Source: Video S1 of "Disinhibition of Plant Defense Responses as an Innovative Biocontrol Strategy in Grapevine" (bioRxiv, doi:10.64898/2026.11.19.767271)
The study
The authors test whether sodium butyrate (NaBut), a histone deacetylase inhibitor, and Belvine, a commercial yeast-extract plant defence inducer, can protect grapevine against disease, alone or together. One pathogen is the oomycete Plasmopara viticola, which causes downy mildew.

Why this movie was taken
It belongs to an assay, done without the plant, of direct effects of the treatments on P. viticola zoospores. Sporangia from infected grapevine leaves were left in water for 1-2 h to release zoospores. Then 200 µL of treatment, here sterile water, was added to 1.8 mL of suspension. Two minutes later, 20 µL was loaded into a Malassez counting chamber and filmed at low magnification with a microscope camera. The bright straight lines are the chamber grid; there is no fluorescent marker. Single panel. The methods state 1 min recordings, but no clock or scale bar is printed, so the real time span of this 121-frame file is unsure. Individual objects are not labelled.

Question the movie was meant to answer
How do the zoospores behave in water alone, and how many enter a given grid square per minute?

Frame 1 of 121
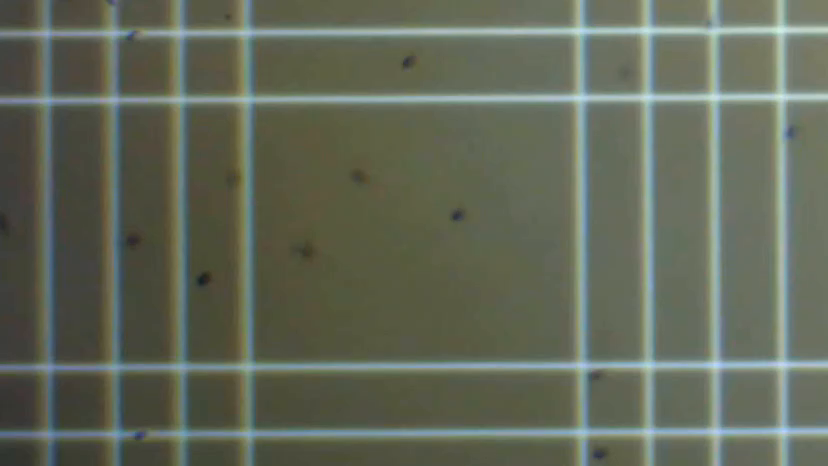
Plasmopara viticola zoospores are the infective swimming cells of grapevine downy mildew: wall-less, with two unequal flagella, and released when sporangia sit in water. In the related Phytophthora parasitica, the forward, hair-bearing flagellum gives most of the thrust and also turns the cell by changing its beat, while the smooth rear one pauses during turns (PMC9068220). On a leaf, zoospores swim in the water film to stomata, shed their flagella, build a wall as cysts and send a germ tube into the pore. Motility costs much energy, probably met from stored reserves, yet P. viticola zoospores are reported to swim for 12-16 h in sterile water (PMC5114239). A treatment that stops it could block infection before any plant defence acts. This water control sets the baseline of swimming and of entries into a grid square, against which NaBut and Belvine can be judged.

At the start, the suspension is sparse, with about fifteen separate dark bodies and no obvious clumping. If the grid has standard Malassez spacing, they are roughly 8-10 µm across, which fits zoospores but does not exclude cysts or small sporangia; flagella are not resolved. Some bodies are sharp and others blurred, so the cells probably occupy different depths of the chamber, though fast swimming could also smear them. Three lie within the large central rectangle. One still frame cannot show which are swimming; displacement in later frames will.

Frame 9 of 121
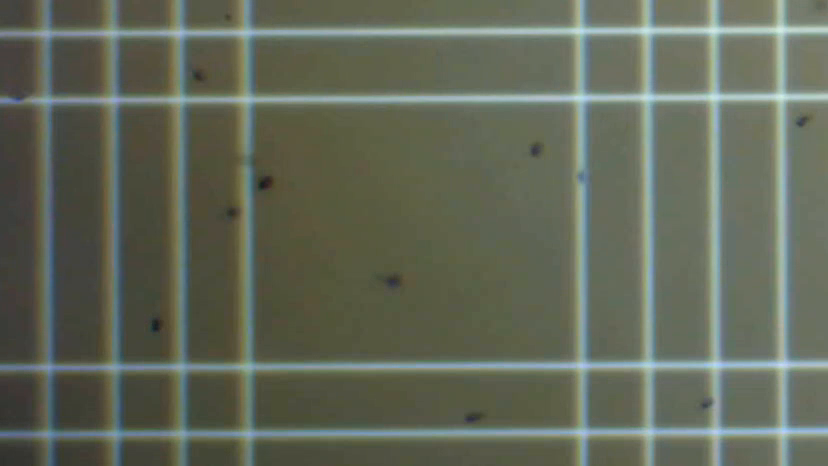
The zoospores are actively swimming in water. Nearly all the cells I can follow advance steadily, neighbours head in quite different directions, and one small speck near the top stays fixed, so bulk flow or Brownian drift cannot explain the movement. Their paths are smooth and fairly straight or gently curved, without obvious stops, which fits continuous flagellar beating, although the flagella remain unresolved.

One sharp zoospore from the left-hand strip crosses into the central rectangle, the kind of entry this assay counts. Two others cross the rectangle's interior. A blurred cell swims steadily to its left border, while a second blurred cell that began just outside that border edges in and slows there. Their paths nearly touch, but the first keeps its pace of about 11-12 µm per frame (standard Malassez spacing), so it is probably the one now on the border. The slow one then makes a second, easily missed entry; the sharp newcomer probably hides it in this frame. The rectangle still holds three clear cells, so traffic measures motility better than occupancy.

The sharp entering cell covered about 85 µm; its speed depends on the uncertain frame interval. One central cell sharpens as it swims, probably changing depth.

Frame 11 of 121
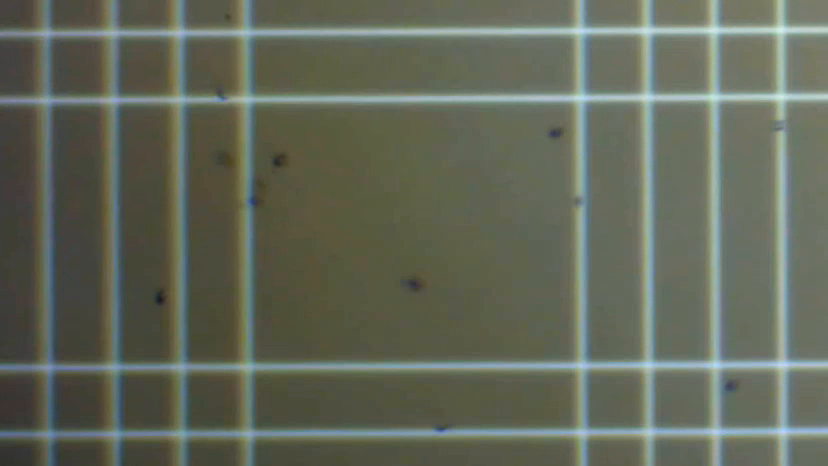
The zoospores keep swimming at a sustained pace, and no sharp cell rounds up, stops or settles as an encysting cell would. With standard Malassez spacing, most advance about 15-25 µm over these two frame steps while the small speck stays put, so the flagella must still be driving the cells in water.

Traffic across the left border of the central rectangle now runs both ways: one zoospore from the neighbouring strip reaches the border and begins to enter, while the blurred one that had reached it moves out. Their opposite headings argue against drift or a shared attractant gradient.

If the file spans a full minute, these steps mean only about 15-25 µm/s, slow beside the roughly 114 µm/s run speed of Phytophthora infestans zoospores (PMC11554144). The clip may therefore cover much less time, which would raise any entry rate per minute. The faint patch where the sharp entrant had been is probably the slow blurred cell that had edged in beneath it. It has barely moved since, so it may be turning or swimming mostly in depth.

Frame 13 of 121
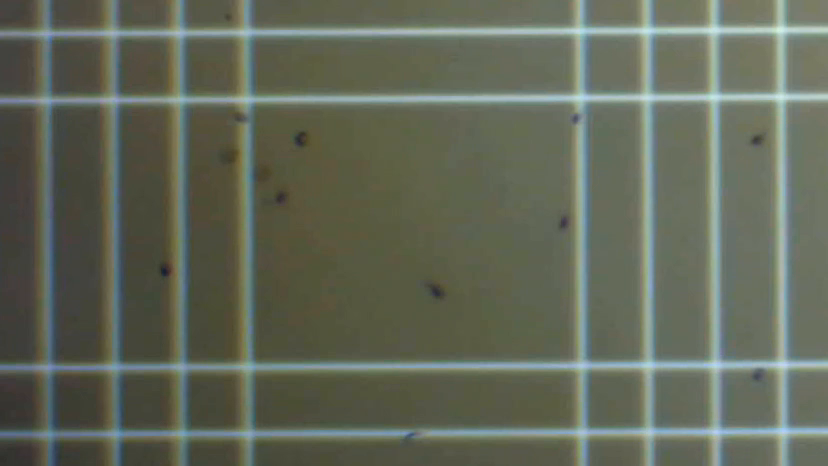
The sharply focused zoospores keep swimming at an even, sustained pace. With standard Malassez spacing, each covers about 17-23 µm over these two steps on its own heading, so flagellar drive seems similar from cell to cell in water.

This motility brings another sharp cell into the central rectangle: the zoospore that was entering from the left is now fully inside, and another swims in across the right border. A third has reached the left border just below its upper corner, while a resident zoospore reaches the right border from inside. Entries and departures are thus nearly simultaneous, as expected from unguided swimming.

Two blurred bodies beside the left border behave differently. The one that had just swum out has almost stopped, shifting only about 5 µm. The slow one just inside creeps about 10 µm. An abrupt pause after a steady run suggests turning, since Phytophthora zoospores nearly halt when they tumble (PMC11554144). Movement in depth or an early step toward encystment could look the same over two frames.

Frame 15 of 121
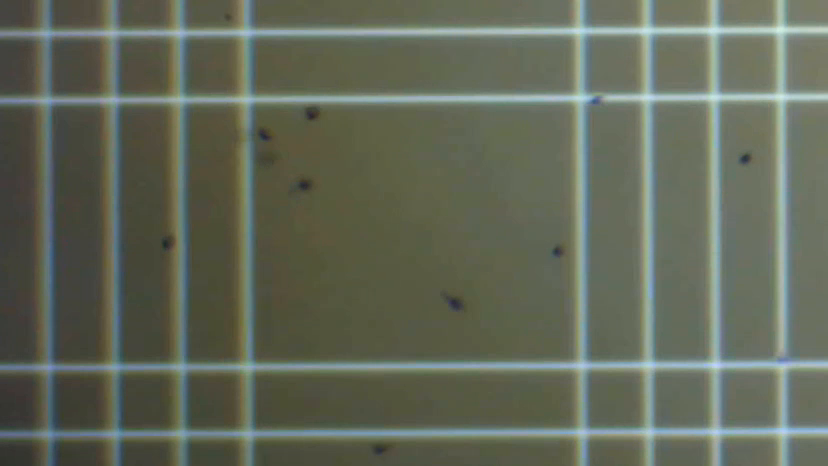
The zoospores exchange across both sides of the central rectangle while their swimming stays vigorous. The cell that had reached the left border near its upper corner completes its entry, and the one on the right border leaves past the upper corner. With standard Malassez spacing, sharp cells mostly advance 16-26 µm, evenly split between the two steps. Three near the left border head in different directions and pass without evident deflection, so shared flow or mutual attraction is unlikely. The cell that came in from the right now swims almost parallel to that border, a gentle turn probably set by its flagellar beat.

The blurred cell that had paused outside the left border now swims back toward the rectangle, covering about 20 µm and reaching the border line. A pause followed by a new heading is what a turning zoospore would show, and it argues against encystment. The other blurred cell covers about 11 µm just inside.

Two sharp cells trail a faint tail about 10 µm behind. Equally dark neighbours have none, so video residue is unlikely. Attached material is possible, as is a rear flagellum, though that should be too thin to resolve.

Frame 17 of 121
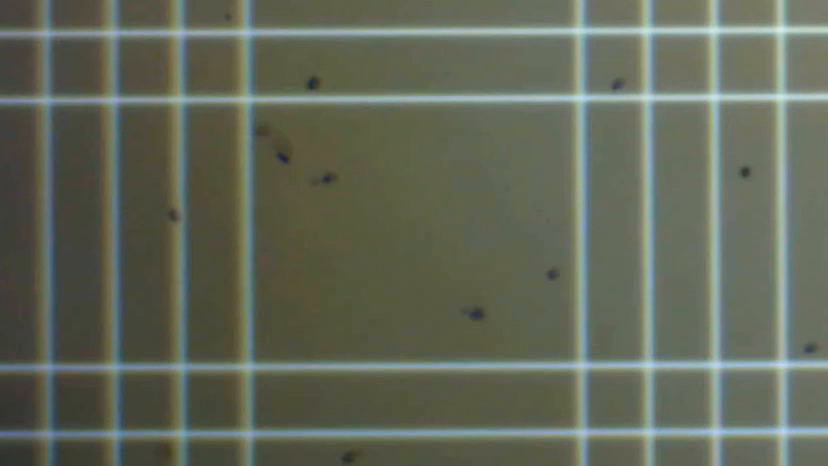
The zoospores keep swimming strongly in water, and no cell I can follow settles or rounds up. Most sharp cells advance about 18-23 µm on their own headings, assuming standard Malassez spacing. One leaves the central rectangle across its top border, so four sharp cells remain inside. The resident near the right border now veers back toward the interior, probably because its flagellar beat steers it in a shallow arc. One cell in the right-hand strips covers only about 10 µm; it could be a weaker swimmer or moving partly in depth, but it is not stationary.

Near the left border, the blurred zoospore that had turned around outside completes its crossing and is now about 10 µm inside. It swam out and back in, so one individual can add to an entry count after leaving. Beside it, a sharp zoospore overlaps the other blurred cell, then continues without evident deflection. This fits cells passing at different depths, though a brief contact is possible.

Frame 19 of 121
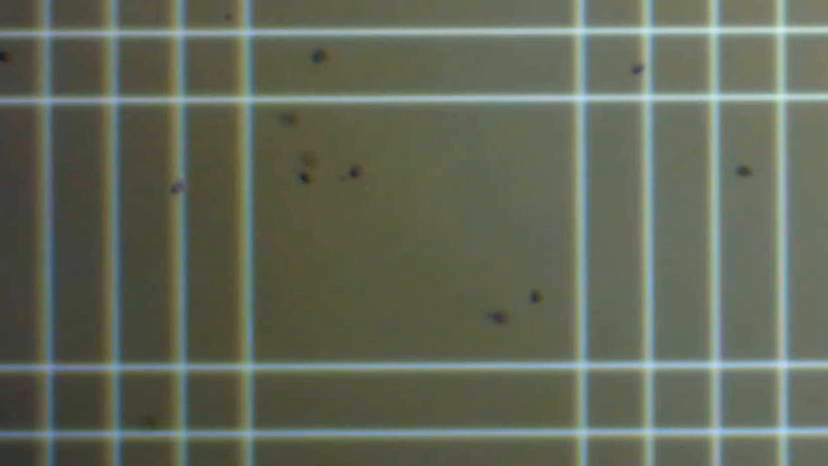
Most zoospores keep swimming vigorously, but one in the right-hand strips has almost stopped advancing. With standard Malassez spacing, it shifts by only about 2-3 µm and reverses, while sharp neighbours cover 17-22 µm on different headings. Its outline changes from round to elongated, so it is probably turning or swimming partly in depth. A pause before encystment is possible, but two steps cannot show it.

Two blurred zoospores now move through the central rectangle. The one that came back in advances about 20 µm away from the left border. The other keeps close company with the sharp cell it met, both heading inward at a similar pace. Chance parallel swimming at different depths is simplest, though brief adhesion or hydrodynamic coupling could also hold them together.

The rectangle thus holds four sharp cells and two blurred ones. I see no clear border crossing in this interval, so entries come irregularly, and counting only sharp cells would underestimate them.

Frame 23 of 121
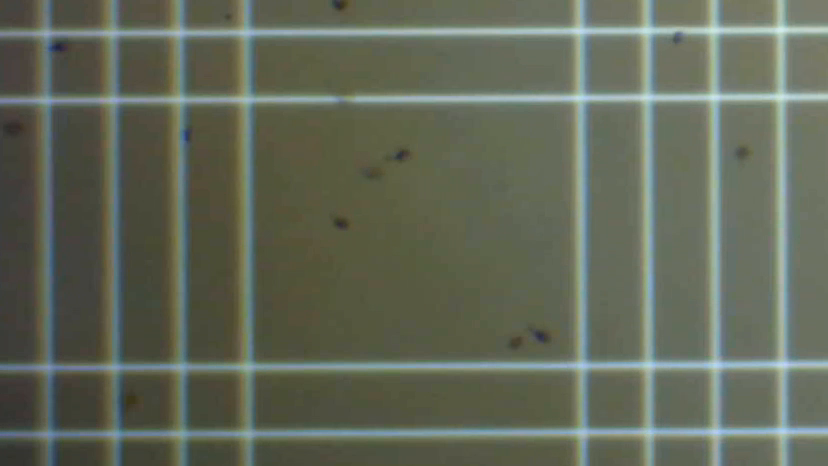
The paired zoospores in the central rectangle separate, so adhesion or hydrodynamic coupling now looks unlikely. With standard Malassez spacing, the sharp cell and its blurred companion each swim 40-50 µm on diverging headings, widening their gap from about 14 to 44 µm. Near the lower right corner, two other zoospores overlap for two frames and emerge on paths that continue their earlier headings. They probably passed at different depths, with no sign of sticking; sustained clumping would have biased the water baseline.

The cell that had almost stopped in the right-hand strips holds nearly still again, then swims about 10 µm in the last step while losing focus. This weakens the encystment reading and favours a turn or swimming partly in depth. A blurred cell at lower left does the reverse, travelling and then stalling for two steps, so progress is intermittent in some cells even without treatment.

The rectangle gains no cell; a blurred one reaches its top border, so its exit is not yet complete.

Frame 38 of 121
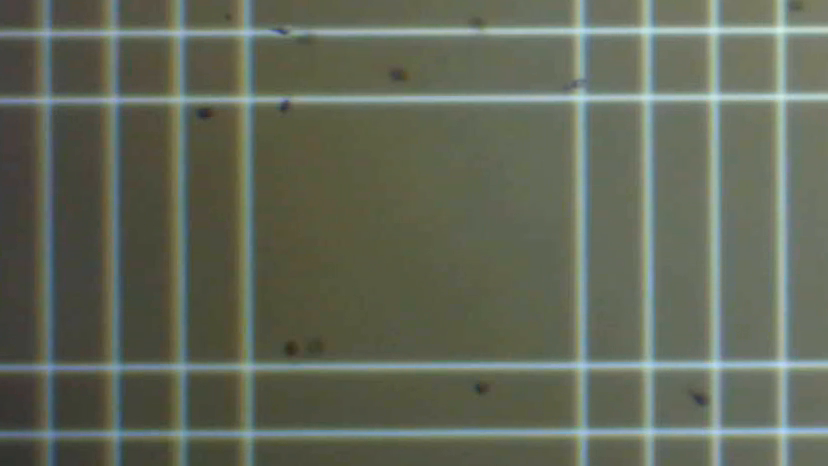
The zoospores have completely replaced one another in the central rectangle, as expected from sustained, undirected swimming. All four sharp and both blurred cells present before have departed through its top, right or bottom sides, the last two sharp ones almost together, one through the top near the right corner and one through the bottom. Two have entered from below and a third is crossing the top border, so a low momentary count can accompany high traffic. The cell leaving through the bottom swam a nearly straight path of about 160 µm at 10-12 µm per frame (standard Malassez spacing), with no sign of slowing, so flagellar propulsion remains well supplied with energy.

Both cells that had stalled, one in the right-hand strips and one at lower left, swim off on new headings at about 12 µm per frame, which argues further against encystment and for turning. The lower-left one swims along below the rectangle and becomes the blurred entrant from below. It overlaps the sharp entrant at the border, but they arrive on different headings and are already about 20 µm apart. The blurred member of the earlier pair likewise meets a second sharp cell, overlaps it near the top border and separates, again consistent with passing at different depths.

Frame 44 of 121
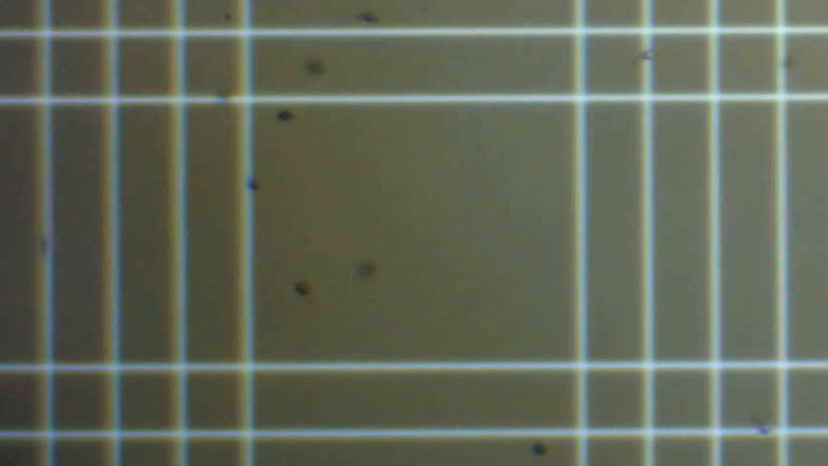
The zoospores keep refilling the central rectangle by independent swimming. The cell on its top border completes entry and one from the left strip crosses in, the two passing about 30 µm apart (standard Malassez spacing) without visible deflection. The first swims a nearly straight 65 µm and already reaches the left border, so some visits are short corner crossings. Entry counts therefore depend on where and at what angle cells cross, as well as on speed. With that cell still on the border, the rectangle holds three sharp cells and one blurred one.

The close pair from below separates from about 20 to 50 µm, so this too was probably a chance encounter. Its blurred member covers about 11 µm per frame, but the sharp one only 7-8 µm. The sharp one weaves, swinging about 15 µm to one side and then halfway back while staying well focused. A wide helical path would look like this from above and would spend part of its thrust sideways, though weaker flagellar thrust remains possible. No cell I can follow settles or rounds up, so motility remains sustained in water.

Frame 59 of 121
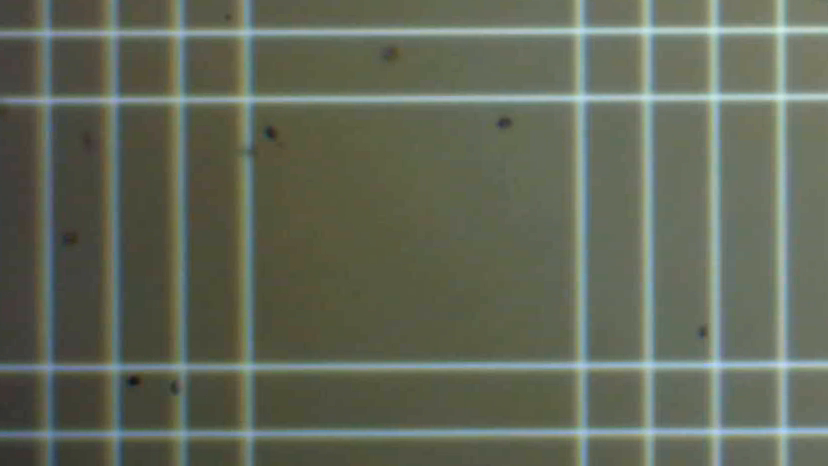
The zoospores sustain their propulsion, and one now shows how it swims. The slower sharp cell advances along its axis at only about 8 µm per frame (standard Malassez spacing) but weaves regularly, roughly 5 µm to either side, one full swing every 7 frames or about 55 µm. That is the projection expected of a helix, and P. viticola zoospores in water are reported to swim helically along nearly straight lines (PMC5114239). A helix this wide would make its true path about 9 µm per frame, so it explains part of the slowness. Extra drag may add to it: a small speck trails about 12 µm behind, probably attached material.

In the central rectangle, the cell from the left strip swims almost straight along the top border for about 160 µm, while another on the left border exits and covers a similar distance downward, both at roughly 11 µm per frame. The blurred cell leaves through the top. A faint zoospore enters across the top border just inside the upper left corner, then overlaps the left border line as it descends: a real but easily missed entry.

In the lower left strips, one cell slows to about 5-7 µm per frame in the last two steps, too briefly to suggest encystment.

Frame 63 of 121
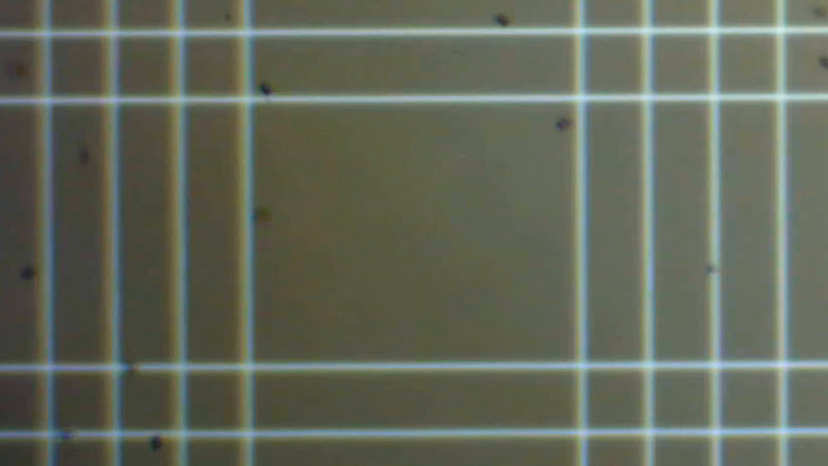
Most zoospores keep swimming, but one in the lower left strips, probably the cell I noted slowing, has nearly stopped. With standard Malassez spacing, it creeps only about 10 µm over four steps, while a nearby sharp zoospore swims about 44 µm. It stays dark and fairly sharp until the grid line obscures it, so travel in depth explains this less easily than weak thrust, turning in place or early encystment. Such pauses can be turns: a blurred cell higher in the left strips creeps upward, stops, and by the fourth step is swimming back down at about 11 µm per frame. In Phytophthora, zoospores likewise lose speed for a moment as they take a new heading (PMC11554144).

The faint zoospore that had been riding the left border is now clear of the line and inside the central rectangle. The slower sharp cell leaves through the top, still at 8-9 µm per frame, which supports a persistent difference in its propulsion or path. The other sharp resident swims straight toward the right border at about 11 µm per frame. Two cells remain inside.

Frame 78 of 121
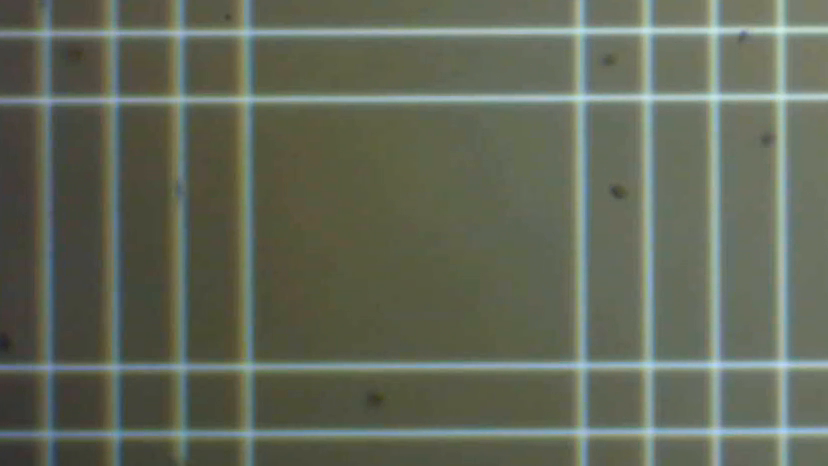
The zoospores leave the central rectangle empty, although swimming has not failed. With standard Malassez spacing, the straight-swimming resident exits right and the faint cell leaves through the bottom. A third enters across the top and exits right within a few frames, cutting the upper right corner. All three hold about 10-11 µm per frame, so an empty rectangle reflects chance traffic in a sparse suspension, and entries remain the better measure of motility.

The near-stopped zoospore in the lower left strips holds its place for a few more frames, then swims off at about 11-12 µm per frame, back the way it came. That is a reversal, so early encystment now looks unlikely. A second cell beside it also slows briefly, then swims on at roughly 8-10 µm per frame and turns. A blurred cell higher up swings from downward to rightward and then upward, slowing for about three frames as it turns. Zoospores in water thus reorient again and again, probably by altering flagellar beat. In the right strips, two zoospores cross within about 30 µm at nearly right angles, without clear deflection.

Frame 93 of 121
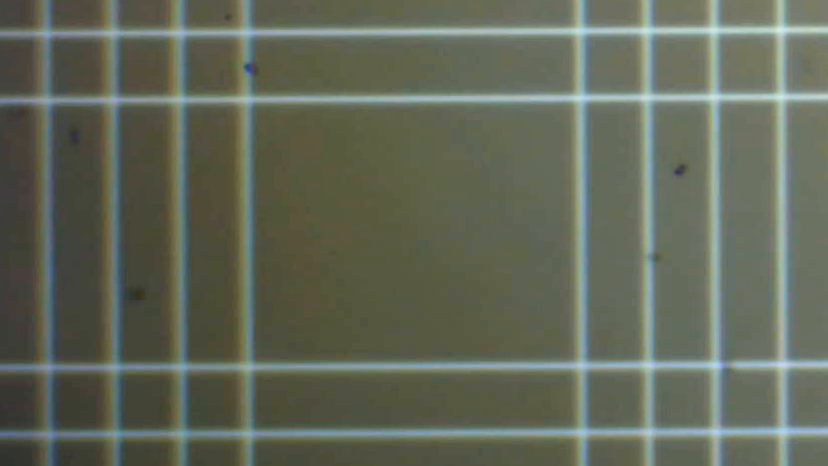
The zoospores now turn while still propelling themselves, so the central rectangle stays almost empty without any loss of motility. With standard Malassez spacing, one faint cell arcs down to its right border, dips about 5 µm inside, then curves back out, keeping roughly 12 µm per frame throughout. This suggests flagellar steering, perhaps with some influence from a chamber surface; the grid line itself need not deflect it. Such a grazing entry could be missed or counted depending on the scorer.

The nearby corner-cutting cell swims almost straight for 150 µm, so turning is individual. In the right strips, the former resident that had crossed the whole rectangle in a straight line halts for about three frames and reverses. It comes back toward the rectangle at only 6-8 µm per frame, having swum out at about 11. A blurred cell in the lower left strips barely shifts for three frames, then moves about 28 µm in two on a new heading, again favouring reorientation over encystment. A sharp zoospore approaches from the upper left but has not yet entered.

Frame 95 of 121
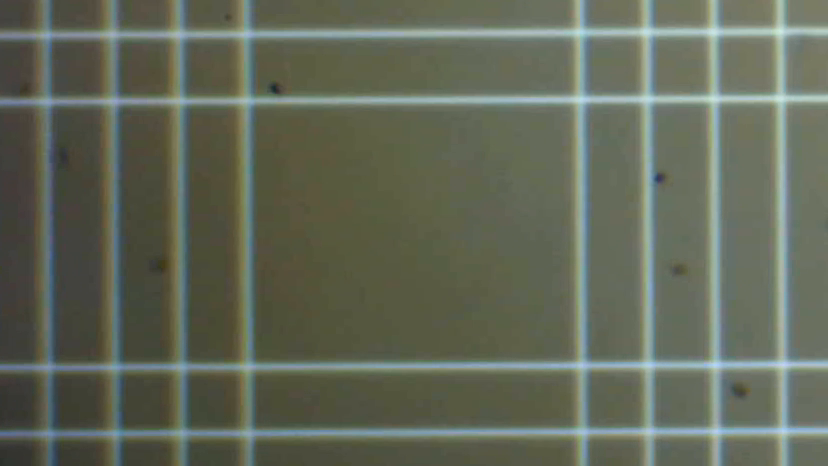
The zoospores keep their flagellar drive while the central rectangle stays empty. With standard Malassez spacing, the sharp cell from the upper left advances about 24 µm in two nearly even steps. It is now in the strip above the rectangle, roughly 10 µm from the top border, so it should enter next but does not yet count. A sharp cell in the right strips also heads toward the rectangle, at only about 8 µm per frame, whereas its two neighbours swim away at 9-11 µm per frame.

The blurred cell in the lower left strips, probably the one that had paused and reoriented, covers about 27 µm on a steady diagonal path. Such sustained recovery is hard to reconcile with encystment. Another faint cell higher up moves about 11 µm, then 6 µm while fading; it is probably tilting into depth, although a brief slowing is possible. The cell at lower right does the opposite, growing clearer as it swims, so the zoospores exchange between depths as well as between squares.

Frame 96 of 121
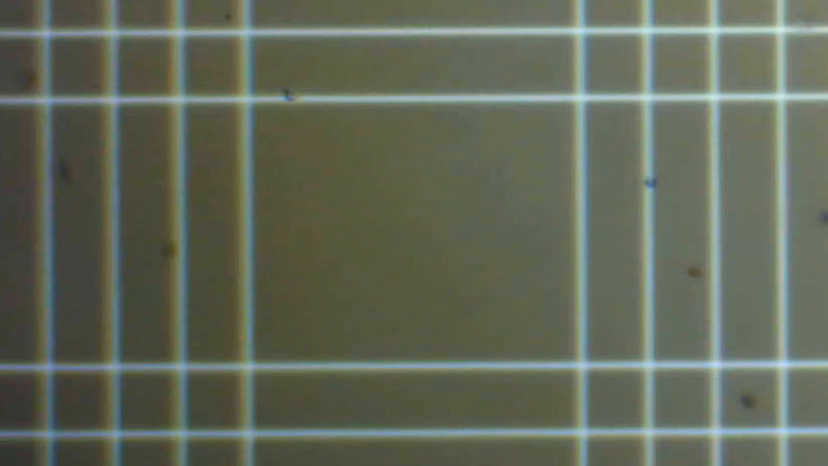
The zoospores are still swimming, and the empty central rectangle is about to gain a cell. The sharp zoospore from the upper left has kept its heading and, assuming standard Malassez spacing, swum another 11 µm to overlap the top border. Its entry has begun but is not complete, so it is not yet a count.

The sharp cell in the right strips again makes only about 8 µm toward the rectangle, with one strip left to cross, whereas its neighbour swims the opposite way at about 12 µm. Such differences between cells in the same water probably reflect individual flagellar thrust or path geometry rather than a shared cue.

In the left strips, the recovered cell continues diagonally at about 14 µm, and the two faint cells above it advance about 8-10 µm on opposed vertical headings. Any slowing there was therefore brief. Another zoospore is coming into view at the far right.

